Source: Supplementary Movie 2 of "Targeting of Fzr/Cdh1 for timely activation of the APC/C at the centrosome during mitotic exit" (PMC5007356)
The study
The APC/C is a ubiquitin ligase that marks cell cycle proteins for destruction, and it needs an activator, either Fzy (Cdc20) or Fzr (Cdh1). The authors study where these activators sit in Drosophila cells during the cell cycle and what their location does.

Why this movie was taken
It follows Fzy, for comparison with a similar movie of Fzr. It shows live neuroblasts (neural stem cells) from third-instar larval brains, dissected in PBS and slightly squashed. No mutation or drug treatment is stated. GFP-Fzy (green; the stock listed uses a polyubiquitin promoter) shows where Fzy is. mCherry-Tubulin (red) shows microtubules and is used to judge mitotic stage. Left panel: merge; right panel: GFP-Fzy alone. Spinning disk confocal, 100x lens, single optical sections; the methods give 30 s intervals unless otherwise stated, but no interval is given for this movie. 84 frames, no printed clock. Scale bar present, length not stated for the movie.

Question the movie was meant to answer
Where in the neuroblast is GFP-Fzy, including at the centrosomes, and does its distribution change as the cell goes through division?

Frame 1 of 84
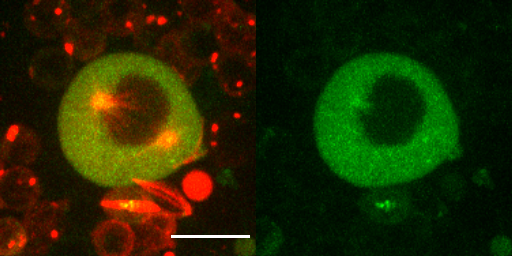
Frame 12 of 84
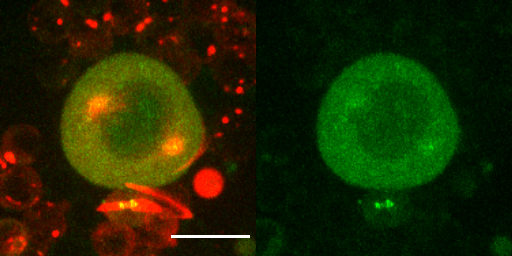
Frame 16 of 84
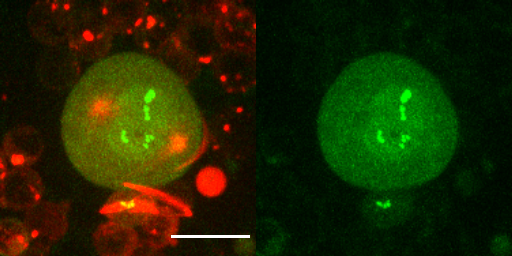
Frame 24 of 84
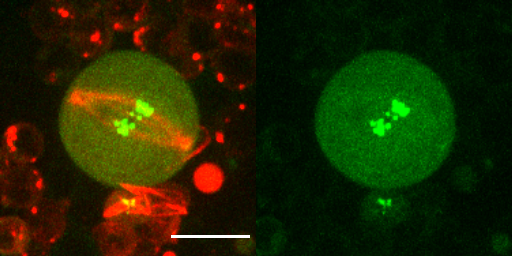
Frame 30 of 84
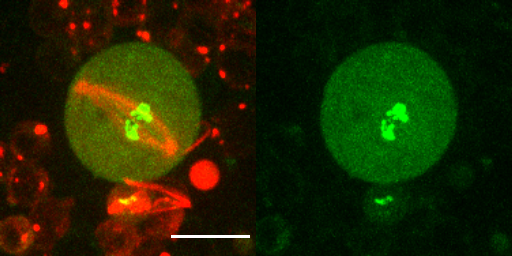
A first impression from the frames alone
Centrosomes lose Fzy as kinetochores gain it. Seen: centrosomal Fzy is about 1.4-1.6 times the cytoplasm at frame 14 and near background by frame 16, while both asters keep tubulin. Foci in the former nucleus go from faint to very bright over the same two frames. Inference: kinetochores may outcompete centrosomes for Fzy, or one mitotic kinase switch may weaken one site and strengthen the other. Abundant cytoplasmic Fzy makes simple depletion less likely, so a switch in binding affinity is worth testing. It would move the APC/C activator from one local site to another at the moment the checkpoint starts.

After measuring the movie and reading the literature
Cdc20 leaves centrosomes as it fills kinetochores
In the one fly neural stem cell filmed, the cell-cycle protein Fzy (Cdc20) fades from both centrosomes at about the time it brightens at the presumed kinetochores, as the source paper already reports, but nothing here shows that one event causes the other.

Nothing in these files tests the proposed cause. No Fzy movie with blocked kinetochore loading, FRAP or kinase inhibition exists here, and the evidence is one optical section of one cell.

What is seen: before nuclear envelope breakdown, GFP-Fzy is enriched at both centrosomes, above the 95th percentile of cytoplasmic discs in 14 of 14 frames each, with ratios of 1.68 and 1.50 at frame 14. The enrichment falls at 2 of 2 centrosomes, but less abruptly than first described. At frame 16 they stand at 1.19 and 1.34, both stay above the null through frame 20, and B keeps a residue in 6 of 12 frames in metaphase. Asters keep their tubulin and total green is flat, although slight dimming of aster A leaves room for a small focus effect.

Presumed kinetochores appear at frame 15 and saturate from 16. The mean centrosomal fall has its midpoint at frame 15.4 (14.2-16.6), the kinetochore rise at 15.7 (14.7-16.3), and nuclear filling earlier, at 12.5. The order of loss and gain cannot be resolved, and A and B differ. Simple dilution fails, because the ratio to local cytoplasm also falls. The kinetochore pool, at least 6.8% of section signal, exceeds the centrosomal pool 8-12 fold, so centrosomal Fzy alone cannot supply it.

Competition remains possible. Against it, cytoplasmic Fzy stays abundant and Fzr leaves centrosomes after breakdown too, with a similar published course; yet Fzr also gains faint mid-spindle signal, so it is an imperfect control. For it, a rerun test found a weak return of Fzy at the left pole in 8 of 10 frames (53-62), soon after kinetochores emptied at 48-51, and lost again in frames 63-72. Anaphase kinase changes could give the same. I favour two parallel consequences of mitotic entry, shared release from the centrosome and BubR1-dependent kinetochore loading, at about 60%.

The observation is already published. The movie's legend states that Fzy 'dissociates from the centrosomes and accumulates at the kinetochores after nuclear envelope breakdown'; Supplementary Fig. 4f apparently shows this cell and 4g plots the fall in eight neuroblasts. PMC5155540 describes the kinetochore side and its BubR1 motifs. Only the causal link is open. Measuring centrosomal Fzy in those BubR1 mutants, with z-stacks, would decide: competition predicts it stays, independent release that it leaves on time.

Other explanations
(1) Kinetochores outcompete centrosomes, about 15%. For: overlapping midpoints (15.4, 15.7); a sink 8-12 times the centrosomal pool; a weak left-pole return in 8/10 frames after kinetochores empty. Against: abundant cytoplasmic Fzy; the return is brief (1/10 frames in 63-72) and weak (1.25 against about 1.6-1.7 at that pole before entry); Fzr leaves too. 
(2) One mitotic kinase switch changes both affinities, about 15%. For: near-synchrony, and reversal of both at anaphase would also fit the weak return. Against: no kinase evidence; kinetochore loading may simply await access after envelope opening. It shades into the main account and the movie cannot separate them. 
(3) Dilution by nuclear filling alone, under 5%. For: cytoplasm falls by about a third, midpoint 12.9. Against: the ratio to local cytoplasm falls as well. 
(4) Focus or scaling as the main cause, about 5%. For: one optical section, saturated red, A dims slightly. Against: 2 of 2 centrosomes fall, asters persist, the low level lasts for tens of frames, and the paper finds it in 8 live neuroblasts and in fixed cells.

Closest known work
Nearest: PMC5007356 (source, opened): same movie, same observation, n = 8 centrosomal trace. What is left as new is only a joint timing for one cell and the untested causal link. PMC5155540 (opened): live GFP-Fzy in larval neuroblasts is cytoplasmic, enters the nucleus at breakdown, appears on kinetochores right after and stays until anaphase; loading is reduced in BubR1 KEN1 and KAN mutants. Centrosomes not discussed in the passages read; those mutants would be the test. PMC10074082 (opened, searched passages): APC/C-Fzr degradation of Spd2; no Fzy transfer found. PMC2173543 (Raff 2002): tried, not in the open collection, content unchecked. PMC5253641: abstract only, HeLa CDC20-MAD2 forms before breakdown.

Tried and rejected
My first version said centrosomes do not refill after kinetochores empty. An independent late-pole test against matched-depth cytoplasm contradicted that in part (8/10 frames), so the claim is withdrawn and competition raised from 10 to 15%. It also said the sink was 'at least ten times' the centrosomal pool; measured, 8-12 fold (lower bound, clipped). First tracker and cortical-rim reference inflated ratios, replaced in a check. The rotated-disc null of a check overlapped nucleus and kinetochores; replaced in a check. Pre-entry 'kinetochore' pixels in a check are centrosomes and noise. The bootstrap could not order loss and gain; A and B disagree by about four frames with nearly touching intervals. The movie interval is not given, so times stay in frames. The right pole was not tested late.

